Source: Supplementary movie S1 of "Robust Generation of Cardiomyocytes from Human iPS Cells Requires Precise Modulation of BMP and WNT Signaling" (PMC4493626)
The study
The authors treat monolayers of human induced pluripotent stem (iPS) cells with growth factors and small molecules acting on BMP and WNT signalling, aiming to turn them into heart muscle cells. Cells first get BMP4 plus the WNT activator CHIR99021, then CHIR99021 alone, then a WNT inhibitor (XAV939 or IWR1) in insulin-free medium, then basal medium with insulin. A later step uses glucose-free medium with lactate.

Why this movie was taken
It shows a living culture of iPS line del-AR1034ZIMA 001 (from human dermal fibroblasts, reprogramming transgene excised) at day 12, before the lactate step. No marker or dye is mentioned; it appears to be transmitted light, and the yellow-brown colour is not a reporter. Single panel, no labels. The first and last frames differ, so the view may shift or change. Many frames are duplicates. Frame interval, real duration and scale are not given.

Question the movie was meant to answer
What, if anything, do the cells do on their own at this stage, where in the field, and with what timing?

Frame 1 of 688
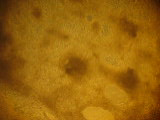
By day 12 these iPS cells should have been steered from pluripotency toward heart muscle. In other work, BMP4 and CHIR99021 push such cells into mesoderm, and later WNT inhibition lets cardiac progenitors form and mature into cardiomyocytes. Human cardiomyocytes made this way often beat without a nerve supply: membrane currents and calcium cycling in the sarcoplasmic reticulum depolarise the cell, calcium entry triggers further calcium release, and actin and myosin in the sarcomeres shorten. Gap junctions pass the depolarisation on, so a coupled sheet can contract as one, while non-muscle cells are merely tugged along. The movie asks whether this culture does so, where and how regularly.

Here the cells have built a nearly continuous, textured layer, with dense mounds where they are probably piled several deep and block more transmitted light. The smooth, bright oval areas near the lower edge are probably gaps where the sheet has pulled apart or never closed, leaving free borders that would reveal tension. Individual cells and sarcomeres are not resolved, and density alone does not identify muscle, since mounds could also hold non-cardiac or dying cells. One frame cannot show contraction; repeated, local shortening with recoil would be the evidence, as opposed to the whole field shifting together.

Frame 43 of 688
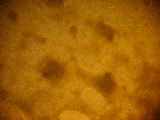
The sheet contracts and relaxes again and again, at least six times in these first 43 frames, so heart muscle cells are probably already beating here. The two large mid-field mounds are drawn toward the smaller mounds above them at about frames 3–5, 9–11, 15–17, 25, 31 and 39, shortening that stretch by roughly an eighth to a sixth, and spring back by about 7, 13, 19–23, 29, 35–37 and 43. One cycle therefore takes about seven frames. Tissue beside the right-hand mounds darkens as it shortens, probably by bunching up and thickening.

Each cycle fits calcium release driving myosin, followed by calcium re-uptake and elastic return. Shortening builds over two to four frames and recoil takes about as long, so neither limb is clearly the faster at this sampling. The lower gap stands tall just as the stretch above starts to shorten, probably because the tissue around it is drawn upward. Both large mounds move together, so the force reaches them through the connected sheet; they may be passive loads rather than its source. The whole field also slides between frames, a change of view that could not change the spacing.

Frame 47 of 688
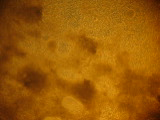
The sheet contracts once more, continuing the rhythm of the first 43 frames, so spontaneous beating by heart muscle cells remains by far the likeliest explanation. After frame 43 the two large mounds are again drawn toward the smaller mounds above them, shortening that stretch by about an eighth. The direction matches the earlier beats and the tissue beside the right-hand mounds darkens again, so the same cells are probably firing, with the same tissue carrying the load.

The stretch is already short at frame 45 and still short at 47, as expected if a near-synchronous calcium rise is spread through gap junctions and the sarcomeres then stay engaged. The tissue around the lower gaps is extended early in the beat and more compact by 47. It may simply be pulled by the muscle above, or it may shorten later itself.

The whole-field slide is another change of view. This onset comes about six frames after the last one, near frames 37–39, so the spacing between beats is much like before.

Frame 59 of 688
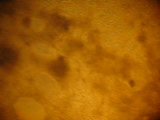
The sheet contracts twice more, making repeated spontaneous beating by coupled heart muscle cells the best explanation. After the hold at frame 47, the stretch between the large and smaller mounds lengthens by frame 51, shortens again by 53, lengthens by 57 and is short once more at 59. Each shortening is about an eighth, in the same direction as before, so probably the same muscle is being re-excited as calcium is released and re-stored.

The tissue around the lower gap follows a different phase. It is stretched at 51 and 57, stays stretched as the stretch above shortens, and recoils only later, by 55. Simple pulling in step with the muscle above would not give this order; delayed activation, a second contracting site or slow elastic recoil could.

These two onsets lie about six frames apart, in line with the six to eight frames between most of the earlier ones. The pacemaker is therefore holding a fairly steady pace, though an unknown frame interval prevents a rate in beats per minute.

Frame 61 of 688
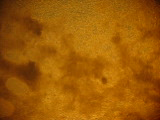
The upper muscle holds its contraction while the tissue below it shortens. The stretch between the upper and lower mounds is still short at frame 61, but the two lower gaps have moved closer together and nearer the right-hand large mound; tissue farther right has also risen toward it. Nearly all of this happens between frames 59 and 60 and then holds.

The same order appeared in the previous beat, with the lower tissue following within about two frames, so the lag now looks like a feature of the beat. An excitation wave spreading through gap junctions, with the lower cells activated later, would explain it, though slow elastic recoil remains possible.

The tissue between the two large mounds darkens and their outlines nearly merge, probably because cells bunch sideways and thicken, but blur at frame 59 makes that less certain. The large sideways slide is a change of view; only the altered spacings indicate contraction.

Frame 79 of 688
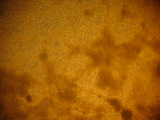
The coupled heart muscle keeps beating at the same pace, and the working area now clearly includes tissue well to the right of the large mounds. The stretch between the right-hand large mound and the smaller mound above it is long at frame 63, short at 65–67, long at 69 and short by about an eighth again at 71–73. These are two fresh contractions about six frames apart, as expected if calcium is pumped back into store and released again at a steady interval.

The tissue beside the small compact clump farther right thickens and darkens at 67 and 73, but is paler and more spread at 65 and 71. At 65 and 71 it is still extended although the upper stretch is already short, which supports later activation or slow mechanical transmission.

By 76 the view has moved rightward, so the upper stretch can no longer be followed. Between 77 and 79 the mounds there change spacing relative to one another, which suggests movement within this tissue too, although blur leaves active contraction versus passive pulling unresolved.

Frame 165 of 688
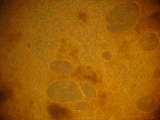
A second, distant part of the sheet beats repeatedly, and faster than the first site, so working heart muscle is not confined to one place. Tissue above the first site also keeps moving as the view leaves it: a small gap and a clump there sit about a tenth farther apart at frames 97–99 than at 95 and 101–103. The view then slides away by 121, when motion blur hides any beating, and settles on tissue pierced by smooth-rimmed ovals, probably gaps in the sheet.

There the largest gap is low and wide at 139, 145, 153–155, 159 and 165, and taller and narrower at 141, 147, 157 and 161–163. Each time it flattens, the thin bridge beside it swings from upright to oblique, the small gap below flattens, and the arc-shaped mound and the dense mound beyond the gaps draw about a tenth closer. The gaps probably deform passively as surrounding myosin-driven tension rises and falls, with the bridge carrying some load. A view shift could not do this.

One cycle takes about five frames here, against about seven at the first site. The two areas may therefore follow different pacemakers, although they were seen at different times.

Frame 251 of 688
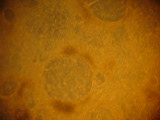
The second site goes on contracting and recoiling about every five frames, and the tissue beyond it beats too, though more weakly. The largest gap stands tall at frames 167, 173 and 177–179 and is low and wide at 169–171, 175 and 181. In the tall phases the thin bridge swings back toward upright, the small gap below turns from flat to upright, and the dense mound moves about a tenth away from the arc-shaped mound. This is what falling calcium and detaching myosin would allow, with the stretched tissue pulling the compliant gaps back into shape before the next beat.

The view then travels into adjoining tissue with many rounded, smooth-edged openings. Here a small mound and a two-lobed gap move apart and together by about 4% (closer at 209, 215 and 219, farther apart at 211–213 and 217), and another mound and gap do much the same at 227–241. The rhythm is again about five frames, so this area is probably driven by, or pulled by, the same muscle as the second site; the smaller movement suggests fewer or weaker muscle cells, or force lost with distance. The large round area at 251 is grainy inside, so it may hold thin cells or be a fluid-filled blister rather than an empty gap.

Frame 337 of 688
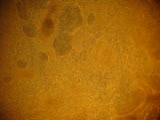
The sheet keeps beating weakly across this stretch, with one nearly still patch. A large opening is spanned by one straight, thin strand, probably a bundle of cells or matrix pulled taut between its rims. From frame 269 to 291 this opening and the dense mound at its rim keep their spacing within about 2%, and the strand keeps its angle, whereas the bridge at the second beating site swung visibly. Even here the mound above the round opening and this rim shift by about 3% between 255 and 279, so faint pulls arrive from elsewhere.

Farther on the movement grows. A strand-crossed oval and the mound above it sit about 4% closer at 305, 309 and 315 than at 307, 311–313 and 317. By 327–337 a dense mound and a small gap below it approach and separate by about 6%, closest at 329 and 335.

The interval is again about five to six frames, so these beats probably belong to the same rhythm as the second site. Muscle, or its pull, therefore reaches well past that site but unevenly, perhaps because stiff or non-muscle tissue around the large opening resists it. Smooth, rounded rims suit steady tension around holes, and grainy interiors suggest thin cells or residue inside some of them.

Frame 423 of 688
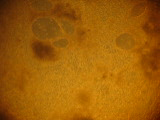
The second beating site has come back into view and is beating as before. The arrangement matches: an arc-shaped mound, a dense mound beyond a gap cluster, and a thin bridge beside the largest gap. The largest gap is low, with an oblique bridge, at frames 393, 397, 403 and 423, and taller, with the bridge upright, at 395, 401, 405 and 421. The dense mound moves away from the arc-shaped mound by about a tenth between 393 and 395 and is back at 397. Myosin-driven shortening and recoil thus repeat about every five frames, the interval seen here on the first visit, so the pace has held. At 423 the tissue is shortened.

The tissue just above this site, with its paired ovals, moves in the same way. A mound there and a small clump are about 5% closer at 367 and 373 than at 371 and 375, and a large oval gap nearer the site switches between broad and tall, for example tall at 379, broad at 381 and tall again at 389. This tissue resembles that seen at 201–221, just above the second site, and probably shares its rhythm; whether it contracts itself or is pulled remains open.

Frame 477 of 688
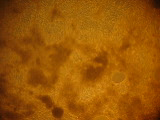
The second beating site completes several more contraction-relaxation cycles, strengthening the case that its muscle beats repeatedly on its own. The largest gap is low at frame 423, tall at 427, low and wide at 429, tall again at 431–433 and low at 435. In the tall phases the small gap below goes from flat to distinctly taller, the bridge swings toward upright, and the dense mound moves away from the arc-shaped mound, as expected if calcium is pumped back into stores, myosin releases its grip and stretched tissue springs back. The interval is again about five to six frames.

Farther along, a mound beside a gap and the ring-shaped mound near it move apart by about 3% at 447 and close again at 449, a small movement that may be passive. The thick, lumpy tissue reached next, with a two-lobed mound beside a small gap, then shortens: between 475 and 477 that small gap is drawn about a tenth nearer the round clump below. The paired elongated and round clumps and the broad mound above them are arranged as they were at 79, so the view has returned beside the first site, and this is probably part of the same beating muscle.

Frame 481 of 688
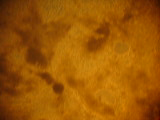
The thick, lumpy tissue beside the first site now relaxes. Between frames 477 and 481 the stretch from the round clump to the small gap beside the two-lobed mound lengthens by about 6%, following the shortening at 475–477. The broad mound becomes darker and more compact over the same frames. Everything also slides together because the view moves, but that alone would not lengthen the stretch or change the mound.

Falling calcium and detaching myosin in the muscle around the two-lobed mound would let this stretch recoil. The broad mound probably gathers itself together as its neighbours stop pulling on it, though blur makes its edges uncertain and a small shift in focus could also darken it. For counting purposes I call this stretch the third site, but it lies next to the first and is probably mechanically joined to it.

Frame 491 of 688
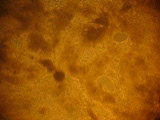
The third site beats repeatedly, so working heart muscle is likely here too. Between frames 483 and 485 the two-lobed mound and the oval gap beside it are pulled toward the round clump, which hardly moves. The clump-to-gap stretch shortens by about 6%, and the gap becomes smaller. By 489 this has partly recoiled, and by 491 the tissue has shortened again. The view also shifts by then, but that could not change the gap or the spacing.

The broad mound behaves oppositely: it is dark and compact at 483 and 488, paler and wider at 484 and 491. It is probably stretched, or lifted out of focus, as neighbouring muscle shortens.

The two onsets lie about six frames apart, compatible with the six to eight frames between most onsets at the neighbouring first site, as expected if both belong to one coupled muscle. The frame interval is unknown, so this is not yet a rate.

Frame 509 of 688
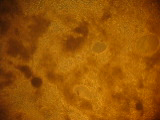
The third site keeps beating, with two more relaxations, each followed by a fresh contraction, so repeated calcium release and re-uptake in coupled heart muscle remains the best explanation. The stretch from round clump to upper oval gap stays short at 494, lengthens by about 6% at 497, is shortened again by 500 and 503, relaxes at 506 and is short at 509. Both oval gaps become rounder in the two relaxed phases and flatter as tension returns, probably as passive windows in the contracting sheet.

From 506 to 509 the upper gap also nears a small dense clump far to its lower right, while the two clumps keep their spacing. The upper tissue is thus drawn downward between steadier anchors, which the simultaneous change of view cannot explain. At 491 the lower gap is still open and flattens only by 494, hinting at later activation or slow force transmission.

The latest onsets are 6 to 12 frames apart, compatible with steady pacing, but sampling and duplicated frames prevent a rate.

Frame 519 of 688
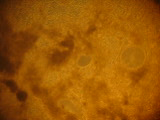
The third site goes through another full cycle: its muscle relaxes from frame 511 to 515, then shortens again by 517. The stretch from the round clump to the upper oval gap lengthens in total by about 9% and then loses most of that within two frames, staying short at 519. The recoil is thus gradual and the new shortening abrupt, as expected if calcium is released quickly in near-synchrony but tension falls more slowly. The upper gap becomes rounder at 511, broadest at 515, when the stretch is longest, and smaller again at 517. The large round opening farther right also stands taller at 511–513 than at 509, so it probably lies in the same mechanically linked sheet.

As the upper tissue shortens at 516, the lower gap is still open and the broad mound still dark and compact. This repeats the order seen at 491 and strengthens the case for a consistent lag, from either later electrical activation or slow force transmission.

Fresh shortening begins about eight frames after the previous onset, again compatible with steady pacing. The larger slide by 519 is a change of view, leaving this spacing almost unchanged.

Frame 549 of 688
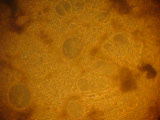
The third site keeps beating, and its pull reaches the large round opening to its right and, more weakly, the tissue beyond. Between frames 524 and 529 the small gap and the two-lobed mound beside it recoil upward while the opening at the lower right stays put. The large opening goes from flattened at 523–525 to nearly round at 527–529, about a fifth taller. By 534 the gap has been drawn back down, as expected when calcium is released again and myosin re-engages.

The same opening is tall at 543 and abruptly lower at 545, losing about a quarter of its height, then fills out again. It probably deforms passively, filling out whenever neighbouring muscle relaxes. Farther right, the next round opening also alternates between narrower and wider by roughly a tenth, although the two openings there keep their spacing within about 5%. Force therefore travels that far but is weakened, perhaps in compliant or non-muscle tissue. Fine parallel lines there persist from 539 to 549 and may be aligned cells, matrix or folds under steady tension.

Tall and flat phases keep alternating, compatible with regular pacing.

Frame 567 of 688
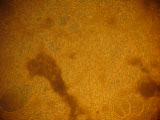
The sheet around the strand-crossed gap probably completes a contraction and recoil, so mechanical activity extends past the large round opening. Between frames 552 and 555, a round opening below the strand-crossed gap widens by roughly a sixth while its height changes little. A patch of tissue farther right darkens, as if thickening. By 558 the opening has narrowed and the patch has paled, while the dense mounds nearby barely move. Such a local, reversible change fits muscle tension pulling on a compliant window and then releasing. However, which phase is the contraction is uncertain, and one small cycle cannot show whether this muscle is active or merely pulled.

The view then travels to a long, dense ridge that narrows to a tail, probably cells piled several deep. From 564 to 567 the ridge, neighbouring mound and paired gaps keep nearly the same spacing, so no beat is established here; three frames apart, similar phases remain possible.

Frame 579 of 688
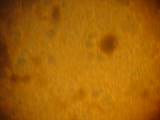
The ridge and surrounding sheet show no clear beat, so this area is probably mechanically quieter than the earlier contracting sites. From frame 567 to 573 the ridge keeps its outline, and its distances to the paired gaps and the mound to its right stay almost constant. At the third site onsets came roughly 4 to 12 frames apart with about 5–6% shortening, so such a beat should probably have shown here. This weakens my suggestion that similar phases were being sampled. The ridge may be non-muscle tissue or immature muscle, or stiff, thick tissue resisting the pull of its neighbours.

One small hint remains: at 571 the round opening below the right-hand mound sits slightly lower and looks wider, returning by 573. That is only a few percent, too little to call a contraction.

From 575 the view slides into adjoining tissue, where a compact rounded mound, probably piled cells, lies beside small gaps. The paired gaps and flanking patches keep their spacing to 579 within the blur, so no beat is established.

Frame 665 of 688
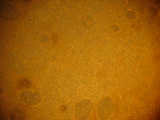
The sheet beats again, weakly at first and then clearly, beyond the quiet ridge. In the many-holed tissue at frames 601–615 the dense mounds keep their spacing within about 1%, and only the compliant openings shift slightly, so little muscle, or little of its pull, is likely there.

Further on the movement becomes regular. From 621 to 631 a bright-spotted clump and an oval gap move apart and together by about 4%. From 635 to 649 a small clump beside the paired lower ovals and a ring-like opening above are farthest apart at 639, 645 and 649, about 5% more than between these times. From 651 to 661 the same ring-like opening moves away from and back toward a faint gap-and-clump pair by about 3–4%, farthest at 651, 657 and 661. Cycles therefore follow one another every five to six frames, as expected if myosin tension rises and falls with each calcium release.

The paired ovals, small clump and ring-like openings are arranged as they were at 343–371, just above the second site, and the interval matches that site. This is therefore probably an outlying part of the same beating region, though small movements cannot show whether its cells contract or are pulled.

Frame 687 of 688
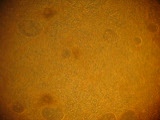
The tissue above the second site keeps beating to the end, which strengthens the case for regular, spontaneous contraction there. After a change of view, the small ring-like opening near the upper right lies closest to the gap-and-clump pair at frames 669, 675, 679 and 685, and farthest at 667, 671–673, 677, 683 and 687, a change of about 3%. The cycles follow one another about every five frames, the interval seen at the second site. The faint oval beside the opening clears and fades as it moves, perhaps as the sheet tilts or changes focus.

The pair is not a fixed anchor: it moves away from the lower left-hand mound by about 4% in the same phases, so the whole upper part of this field is drawn upward and released together. Muscle above or beyond the opening, perhaps outside the view, probably contracts and stretches this tissue. The two left-hand mounds change spacing by only about 1%, so the force fades toward them, as expected of patchy muscle in a compliant sheet. The frame interval is unknown, so no rate in beats per minute follows, and synchrony with the first site remains untested.

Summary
This day-12 sheet shortens and recoils on its own from the first frames to the last, best explained by coupled human cardiomyocytes: calcium release engages actin and myosin, gap junctions probably spread excitation, and calcium re-uptake allows recoil. Cells, sarcomeres and calcium are not resolved. At the first site, mound spacing shortens by an eighth to a sixth at about frames 3–5, 9–11, 15–17, 25, 31 and 39, then again at 45, 53, 59, 65 and 71. A second area flattens and recoils its gaps at 139–181 and again at 393–435. The tissue called the third site beats at 475–519. Weaker beats of about 3–6% appear in most other tissue visited, including 207–241, 299–337, 365–379 and 621–687.

The independent areas are fewer than the visits. The paired clumps and broad mound at 79 recur at 477, so the third site adjoins the first. The last area, 635–687, is tissue already passed at 343–371, just above the second site. A ridge at 565–577 stays still within about 1%.

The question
The movie answers it largely. Cells contract spontaneously and repeatedly: spacings and gap shapes change reversibly, which a moving view cannot cause. Beating is widespread but uneven, strong around the first and second sites, weak in the many-holed tissue and not detected at the ridge. Timing is fairly regular: about seven to eight frames per beat in the first-site muscle on both visits, and about five to six in the second site and the tissue above it on both visits. The unknown frame interval prevents a rate in beats per minute. Synchrony between distant sites is untested, weakly moving tissue may only be pulled, and without a marker, cardiac identity rests on the movement.

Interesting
First, the two main areas keep different intervals, and each keeps its own when revisited. In other monolayers of human stem-cell cardiomyocytes, a small group of pacemaking cells starts each wave, which spreads through gap junctions (PMC5339708). Two intervals in one sheet suggest two pacemakers separated by poorly coupled tissue, or conduction that fails on some beats. Confidence is moderate, since the areas were never seen together; wide-field calcium imaging would settle it.

Second, tissue below the first site shortens within about two frames after the tissue above (53–55 and 59–60), and the third site shows a similar order at 491–494 and 516. Two frames is over a quarter of a beat, probably too long for conduction across one field at the roughly 35 mm/s measured in day-18 human sheets (PMC5339708), unless coupling is poor. Slow elastic transmission is therefore at least as likely. The lag is moderately sure, its cause unsure; voltage imaging with a myosin inhibitor such as blebbistatin would separate them.

Third, smooth-rimmed openings change shape with the beat (139–181, 523–529, 543–545), probably as passive windows in a tense sheet. Confidence is high that they deform, lower that they are empty, since some look grainy. Cutting a spanning strand or traction measurement would test this.

Fourth, the dense ridge stays still for longer than one beat, so thickness does not predict beating. It may be non-muscle, immature or too stiff to shorten; troponin T and stromal-marker staining of that spot would help.

